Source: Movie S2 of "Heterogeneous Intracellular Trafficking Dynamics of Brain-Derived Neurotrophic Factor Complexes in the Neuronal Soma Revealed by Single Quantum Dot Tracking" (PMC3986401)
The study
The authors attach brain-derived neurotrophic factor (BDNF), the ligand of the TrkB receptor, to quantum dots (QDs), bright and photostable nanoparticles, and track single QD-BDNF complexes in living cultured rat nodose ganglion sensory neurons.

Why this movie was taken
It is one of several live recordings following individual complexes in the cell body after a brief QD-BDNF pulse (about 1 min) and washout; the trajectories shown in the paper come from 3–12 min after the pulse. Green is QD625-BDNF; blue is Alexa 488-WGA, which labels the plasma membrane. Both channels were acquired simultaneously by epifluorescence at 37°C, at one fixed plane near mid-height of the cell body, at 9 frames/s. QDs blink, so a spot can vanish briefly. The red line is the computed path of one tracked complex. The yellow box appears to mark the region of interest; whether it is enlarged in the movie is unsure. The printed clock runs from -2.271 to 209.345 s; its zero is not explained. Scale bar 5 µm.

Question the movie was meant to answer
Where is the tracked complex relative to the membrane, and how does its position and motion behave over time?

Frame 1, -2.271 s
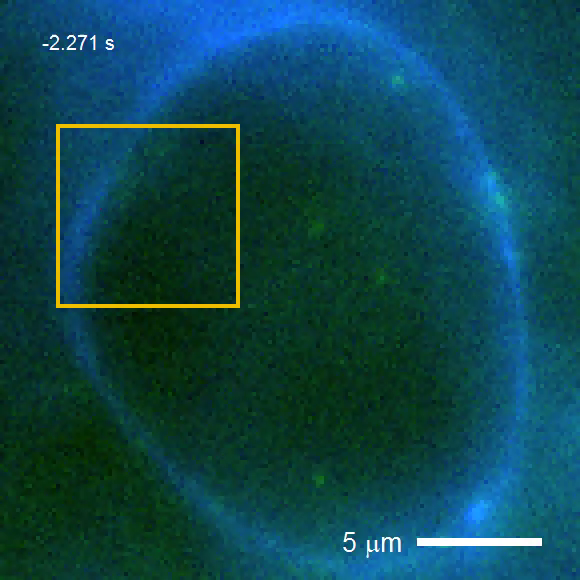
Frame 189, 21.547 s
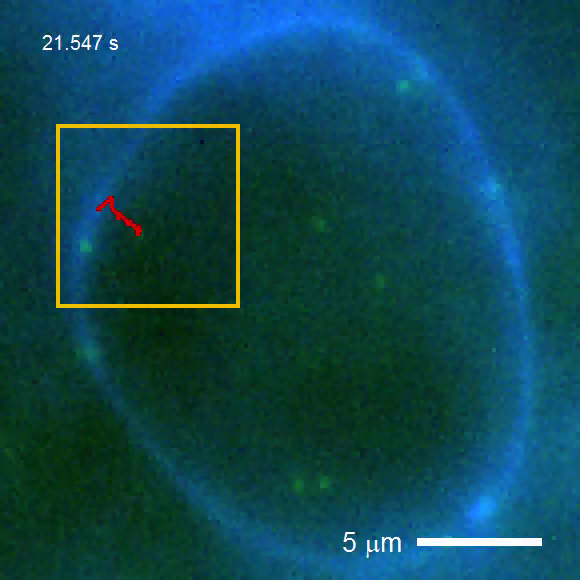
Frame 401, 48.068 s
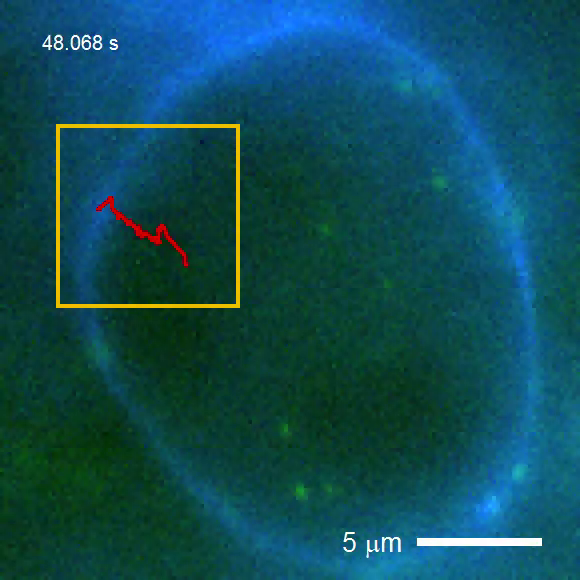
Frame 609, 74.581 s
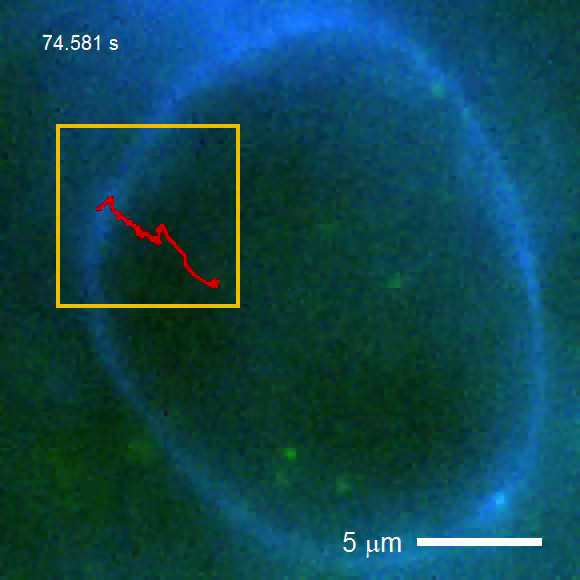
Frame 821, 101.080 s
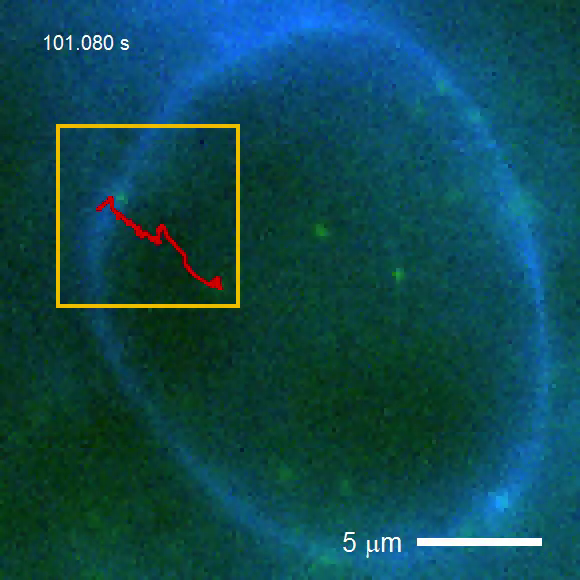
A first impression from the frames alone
The tracked complex sidesteps across its path just before its fast inward runs, as if it changed track. The frames show the path stalling near 40 s, hooking about 0.6 µm sideways by 44-46 s, and then leaving from the far end of the hook on smooth runs at about 0.7 and 0.9 µm/s. Earlier motion is slow and jagged. Endosomes are known to switch filaments at cytoskeletal crossings and change motor teams. Inference: the cargo may have moved from a cortical track to a microtubule, the sidestep being the transfer. Part of the first run is interpolated across a 1.5 s gap.

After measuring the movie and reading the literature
A cargo's real sideways hook, already plotted
In one nerve cell, one growth-factor-carrying particle stopped, darted about 0.7 micrometre sideways, paused and then headed inward; the movement is real, but the source paper already plots it as a short run, and nothing in the movie shows that the particle changed from one type of track to another.

What cannot be tested comes first: no filament or motor is labelled, so why this cargo moved sideways is unknown, and everything below rests on one complex in one cell.

The complex creeps inward from the membrane for half a minute, stalls and steps sideways. The step is real. With the red line masked, the strongest green peak shifts from (160,246) px in the averaged stall to (155,224) at frame 358 and (163-165,224-231) at frames 373-379. It beats the control limit in 5 of 9 analysed hook frames; the other four are at noise. The drawn step is 0.74 µm, 0.68 µm across a path whose scatter is 0.09 µm. The membrane image did not shift. Of five other dots tried, two were well measured and stayed within 2 px; the rest crept or were unreliable.

The first reader's account needs narrowing. The step occurs at 42.4-42.8 s, earlier than stated, at about 0.74 µm/s. The complex dwells about 2.5 s, seems to turn back about 0.4 µm on thin evidence, and goes dark. The first inward run is drawn across a gap of about 1.2 s, so its smoothness means nothing, though its far end is a real dot. The cargo ends near the extension of its old axis, so there is no lasting lane change. After a stop of about 2 s the faster second run starts with no sidestep: 1 of 2 runs.

I read this as ordinary stop-and-go motor transport with a turn, perhaps at a filament crossing. A bending microtubule or a detour round an obstacle also fits. Transfer from cortical actin to a microtubule remains possible but has no direct support.

None of three other movies shows the same sequence, but each holds one selected track and only S4 has a long stall before a run. That is too few to say sidesteps are unusual or unrelated to runs.

The paper already plots the event. Fig 5C draws the hook and labels a stall c, a displacement d at 0.72 µm/s and runs e and f. Matching d to the hook uses a 2.27 s clock offset that I infer; my hook speed agrees, while my run speeds (0.87 and 1.4 µm/s) are higher than the paper's (0.62 and 1.0). The text calls these linear displacements with short pauses and likens the stops to motor switching. Pausing and switching at crossings (PMC5482975), detours (PMC10645962) and slow actin-bound then fast motion (PMC12302527) are known. What is left is an unremarked sideways direction in one track.

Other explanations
1. Cortical actin to microtubule transfer (the reader's idea), about 10%. For: slow jagged motion then fast; slow motion on F-actin then fast departure is known (PMC12302527). Against: the hook already moves at run speed about 2.5 s before the inward run; the cargo rejoins its old axis; the second run has no sidestep; no actin or tubulin label.
2. The same microtubule bends sideways and relaxes, about 20%. For: out-and-back shape. Against: two other dots stayed within 2 px, though a local bend need not move them. Not excluded.
3. Detour round an obstacle, about 15%. For: return to the axis after a stall. Against: 0.68 µm far exceeds the published off-axis change of 83 nm; no obstacle seen.
4. Linking error, about 8% for the hook and 15% for the link across the gap. For: dim blinking dot, 4 of 9 hook frames not above noise, gap of about 1.2 s. Against: the strongest peak lay at the hook in 5 of 9 frames; authors inspected links by eye. I did not separately test for a weaker second dot left at the stall.
5. Noise, drift or focus jump, below 3%. Against: 0.68 µm is about 7 times the drawn path's SD; WGA shift <=0.25 px.
These overlap with the main reading and do not sum to 100%.

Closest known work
PMC3986401 (source, opened) is nearest: the same event drawn, with its speed, in Fig 5C; only its transverse geometry goes unremarked.
PMC5482975 (opened): endolysosomes pause, pass, switch or reverse at microtubule crossings (citing Bálint 2013), pausing about 6 s; off-axis changes of about 83 nm help pass obstacles. Same: stall then a new direction. Differs: filaments imaged, other cargo, much smaller off-axis step.
PMC10645962 (opened): label-free cargo tracking with detours at roadblocks, waits at intersections and U-turns. Same kind of behaviour; other cargo and method.
PMC12302527 (opened): QD-labelled cargo slow on F-actin, then leaving for fast movement. Nearest to the transfer idea; actin imaged.
PMC11304332 (abstract opening only): endosome rotation in pauses and runs linked to motor exchange. Bálint 2013 was searched for and not found; known here only through PMC5482975.
Left as new: at most the description of segment d as sideways, in one track.

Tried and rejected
The first localisation pass was caught by the yellow box and discarded; a check excludes the box. Early reference-spot coordinates were offset by the panel title and found nothing; a check corrects them. Rejected as the cause: stage drift, noise, and a common shift of the other dots (with only two of five dots well measured). Link between sidesteps and runs: 1 of 2 fast runs here has one; an earlier bend at 4.6-8.4 s, whose straight pieces are drawn across gaps, leads only to slow jagged motion; S4 leaves its stall without one. Not supported, but too few events to reject.

